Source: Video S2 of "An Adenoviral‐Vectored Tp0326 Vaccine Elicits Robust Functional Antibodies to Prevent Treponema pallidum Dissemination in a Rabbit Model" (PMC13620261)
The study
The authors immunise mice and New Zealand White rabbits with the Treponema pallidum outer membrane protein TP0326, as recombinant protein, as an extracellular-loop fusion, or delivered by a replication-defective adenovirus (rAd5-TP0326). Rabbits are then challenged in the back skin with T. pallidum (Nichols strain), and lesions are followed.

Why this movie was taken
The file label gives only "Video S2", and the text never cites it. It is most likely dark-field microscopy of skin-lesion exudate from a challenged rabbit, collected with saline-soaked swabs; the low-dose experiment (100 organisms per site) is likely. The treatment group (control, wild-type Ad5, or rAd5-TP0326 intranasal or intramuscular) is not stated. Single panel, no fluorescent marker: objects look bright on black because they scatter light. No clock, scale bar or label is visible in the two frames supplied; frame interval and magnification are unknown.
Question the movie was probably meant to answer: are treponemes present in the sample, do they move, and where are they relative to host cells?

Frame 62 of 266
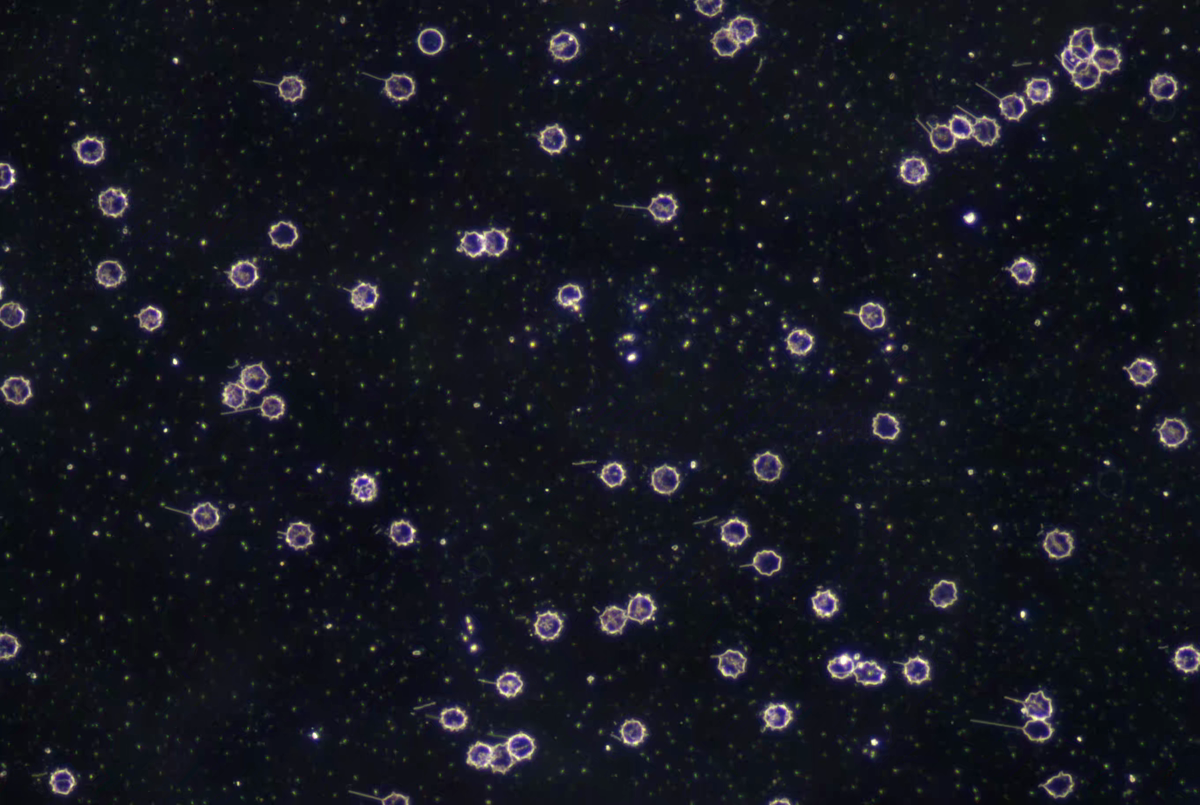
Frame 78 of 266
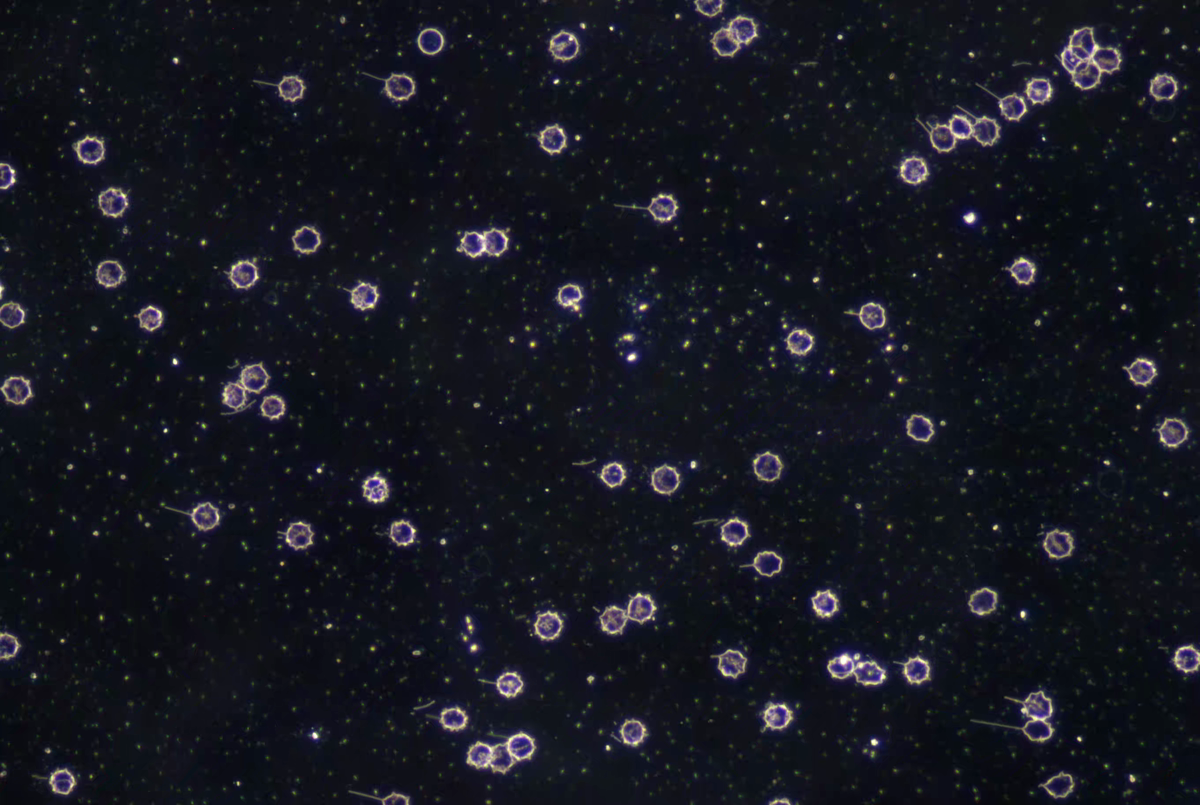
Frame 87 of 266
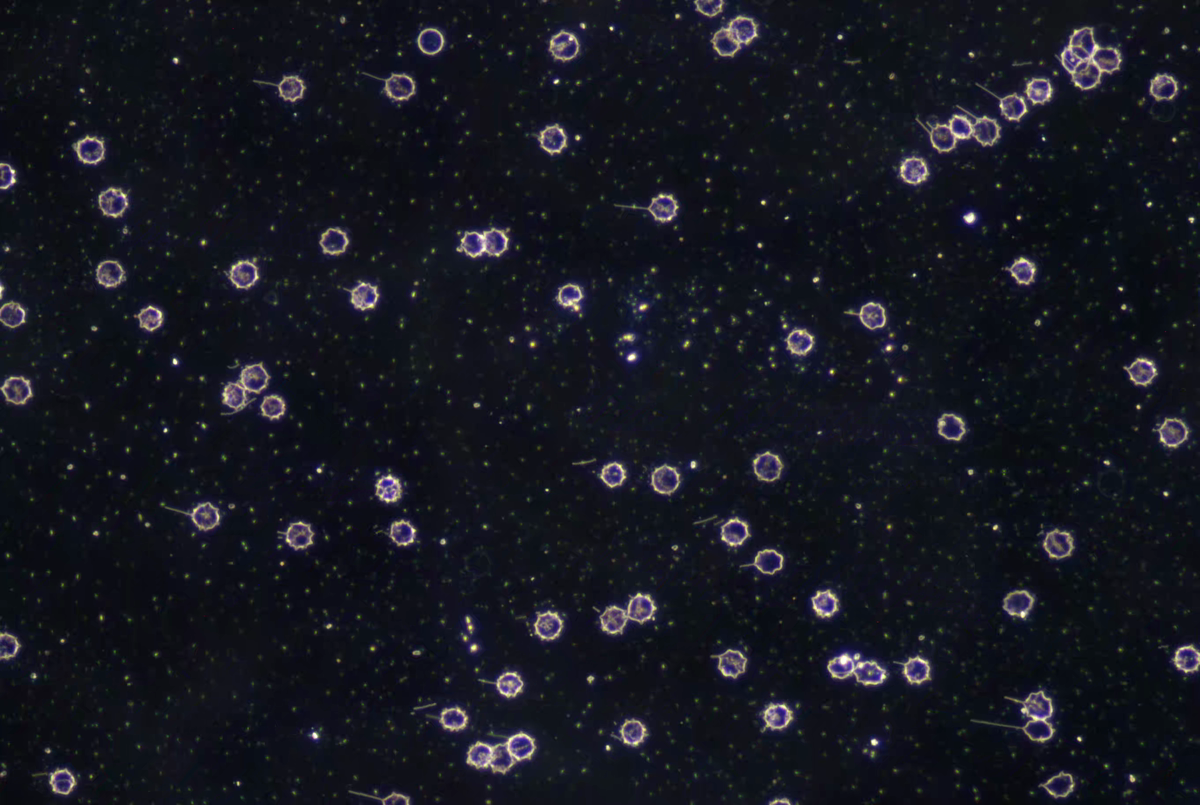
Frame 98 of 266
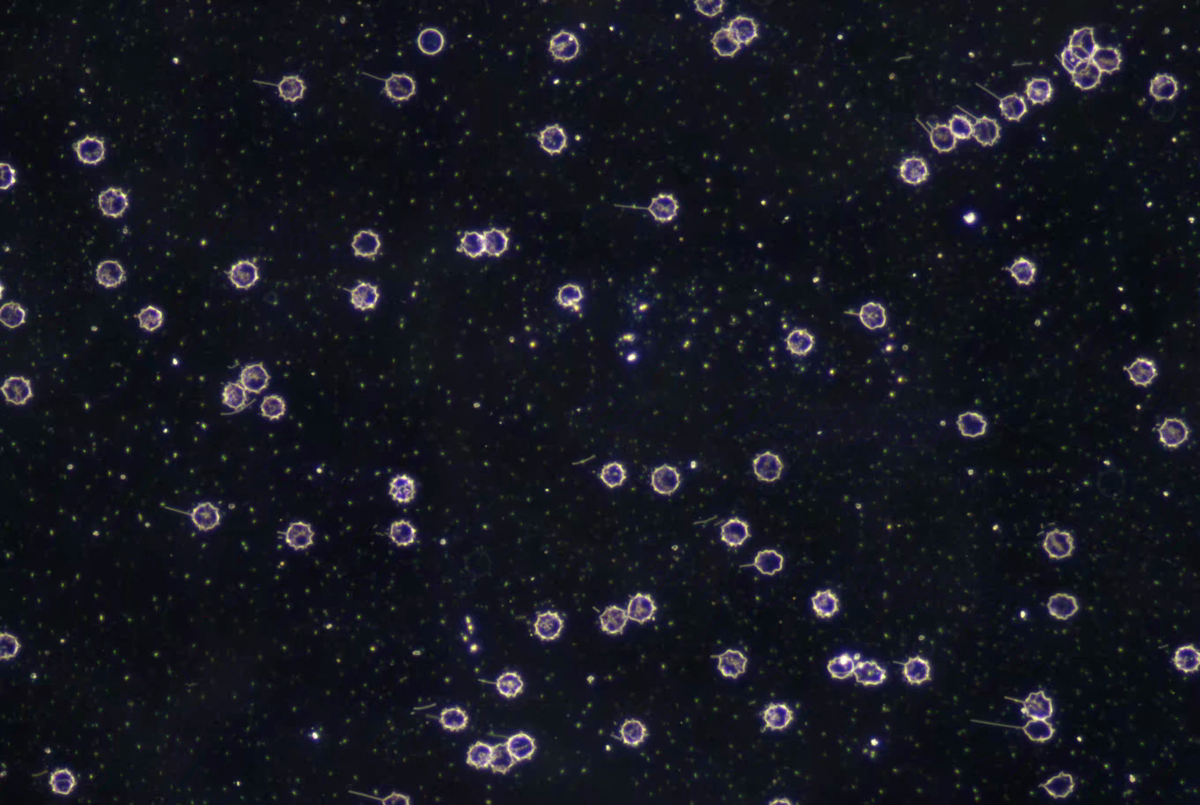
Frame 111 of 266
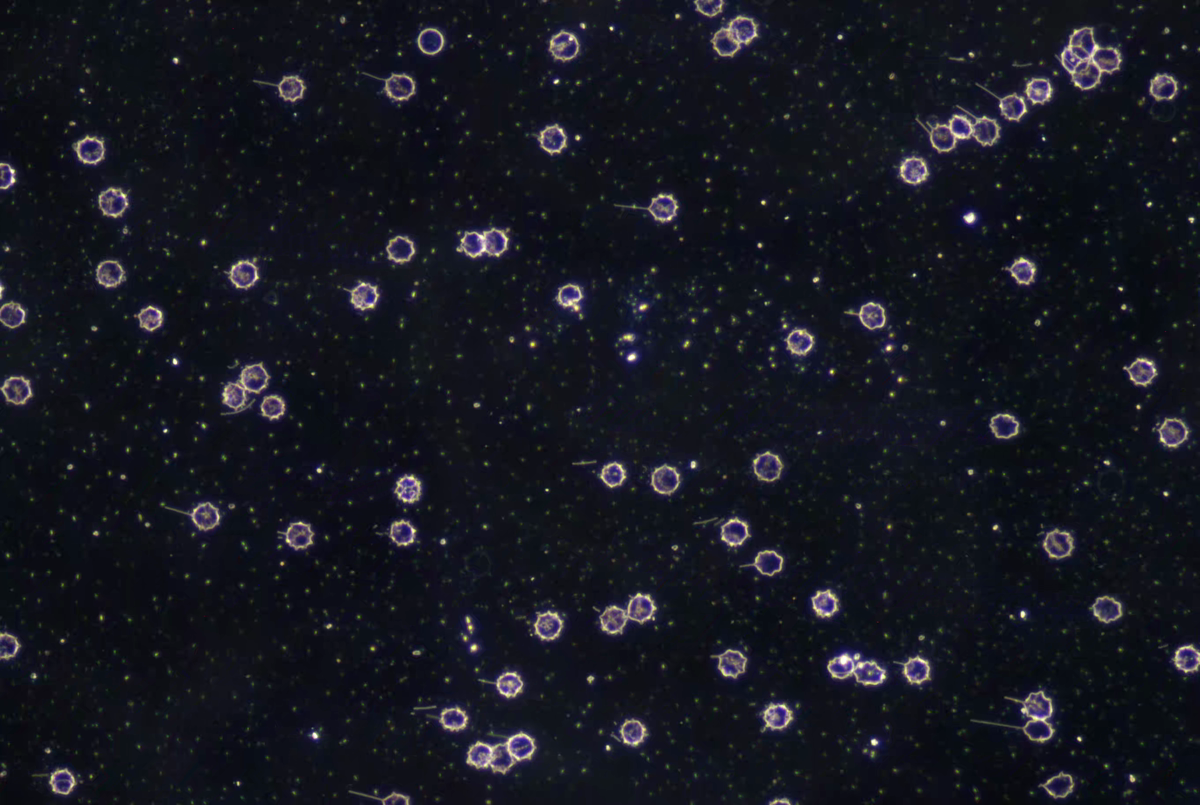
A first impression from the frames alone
Strand-held erythrocytes recoil upstream each time the flow drops. The notes record three flow lulls (about frames 61–66, 229–238 and 258–266) in which several strand-bearing cells shift upstream by a few hundredths to nearly a tenth of a diameter. Strandless stationary cells do not shift. After the first lull the cells settle back downstream, so the link stretches reversibly. It is known that sheared erythrocytes stuck to glass pull out membrane tethers. I infer either such a tether or a treponeme attached at both ends and pulling out a membrane cone. If it is a treponeme, the movie contains an unplanned force test of a spirochete-to-red-cell attachment.

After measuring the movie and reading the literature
Strand-held red cells spring back when flow slackens
Red blood cells stuck to the glass move slightly upstream when the current weakens and are pushed back when it returns, and those held by a thin strand, which may be a syphilis bacterium, move about twice as far as the others.

The first reader's strict claim fails its own test: cells without a visible strand also recoil, 14 of 17 in the first lull. A graded version survives. What the strand is, and which part stretches, is untested: there is no label, no treponeme-free control, no controlled flow and no scale.

The field holds crenated discs of red-cell size, many with a thin strand on the upstream side. A few free cells drift past and report the current, which slackens near frames 60-67, 229-238 and 258-266.

In the first lull 52 of 55 stationary tracks moved more than 0.05 px upstream, and 41 and 40 did so in the next two. Strand-bearing tracks moved about twice as far as strandless ones in all three lulls (p=0.00014, 0.0008, 0.002), and 14 of 19 recoiled every time against 5 of 17. The contrast leans on cells with a pointed rim: without these and two clusters it weakens and is lost in the third lull (p=0.10). The largest move, in cell 63, is 7% of a diameter. All 19 strand tracks moved back after the first lull. Fixed specks and three fully stuck cells stayed still. In two of four strands the upstream tip was measurably still while the cell moved; the other two were too noisy.

The identity of the strand rests on single events. At cell 37 a strand came off, swung about its upstream anchor and did not visibly retract, as a stiff rod would. In Video S1 one cell lost its downstream tether: that tail was absorbed into the cell, like membrane, while its upstream strand shortened by 30% and brightened in proportion. Against this, cell 63's strand brightness did not follow its length, no helix is resolved, and colour and width do not discriminate. I infer that some links include a treponeme with a membrane cone; pure membrane tethers remain possible.

Video S1 repeats the recoil: 30 of 32 strand and 7 of 9 strandless tracks dip together, though its early drifters show little strand effect.

In the passages read, the paper describes none of this. It cites Video S1 as treponemes being internalised by host cells. The cells I see there look mainly like erythrocytes with strands outside them, so that reading deserves caution. Figure images were not supplied, so Fig. 7d is unseen.

Recoil of tethered cells is known, nearest in T. cruzi on nanotubules and E. coli on pili. Only the setting is new.

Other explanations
1. Pure red-cell membrane tethers on glass (0.3 for most links). For: pointed rims, creep, absorbed downstream tail in Video S1, cell 63's brightness not tracking length. Against: one released strand that did not retract; one strand with conserved length times brightness. Each is a single event.
2. Compliance of the cell body or hidden contacts, no strand needed (certain contributor). For: 14 of 17 strandless cells recoil in lull 1. Against as full account: strand medians are about double, and 9-10 of 19 strand tracks exceed every strandless one. Strands hidden under a cell would blur the classes.
3. Stage drift, focus or codec artefact (<0.03). Specks and cells 3, 4, 32 are still. Whole-image changes at frames 19-20 (probably missing time) and 250-251 (probable key frame) occur in both movies; they are outside lulls 1 and 2, while lull 3 and its baseline lie on opposite sides of the second.
4. Treponeme motility pulling the cell (<0.05 for the timing). Many cells move together and follow the drifters.

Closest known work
Nearest opened: PMC10032539 (matched passages). T. cruzi on membrane nanotubules is dragged by flow and returns near its original position when flow stops, with fast extension then creep. Same: reversible tether recoil. Differs: parasite's own tether, controlled flow, no red cell or spirochete. It cites Hochmuth, Mohandas and Blackshear 1973 on red-cell membrane elasticity by fluid drag (PMC1484338), which could not be opened and may cover the red-cell mechanics.
PMC3683016 (opened): E. coli on pili moves against the flow when shear falls; pilus coiling, not membrane.
PMC12413778 (opened): live treponeme videos from chancres; no match for red blood, erythrocyte, attach or tether.
PMC9600505 (abstract only): relapsing-fever Borrelia bind CD55, present on erythrocytes; no mechanics.
PMC5431505 (abstract only): T. pallidum Tp0751 as vascular adhesin; no red cells.
LEFT AS NEW: only the setting, erythrocytes in syphilitic exudate on possibly treponemal strands. Recoil itself is known.

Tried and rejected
Strict strand/no-strand split: rejected, 14 of 17 strandless cells recoil. Strand effect without pointed cells and clusters: weak, gone in lull 3 (p=0.10). Stage drift: rejected by 450 specks. Registration bias: rejected by imposed shifts. Colour and width to separate tether from treponeme: do not discriminate; the 51-lower profile missed its target and was discarded. First ridge trace in Video S1 failed, replaced by a mask measure. Brightness test on cell 63: against the fixed-material reading. Early Video S1 drifters: little or no strand difference. Eight literature searches found no identical case.

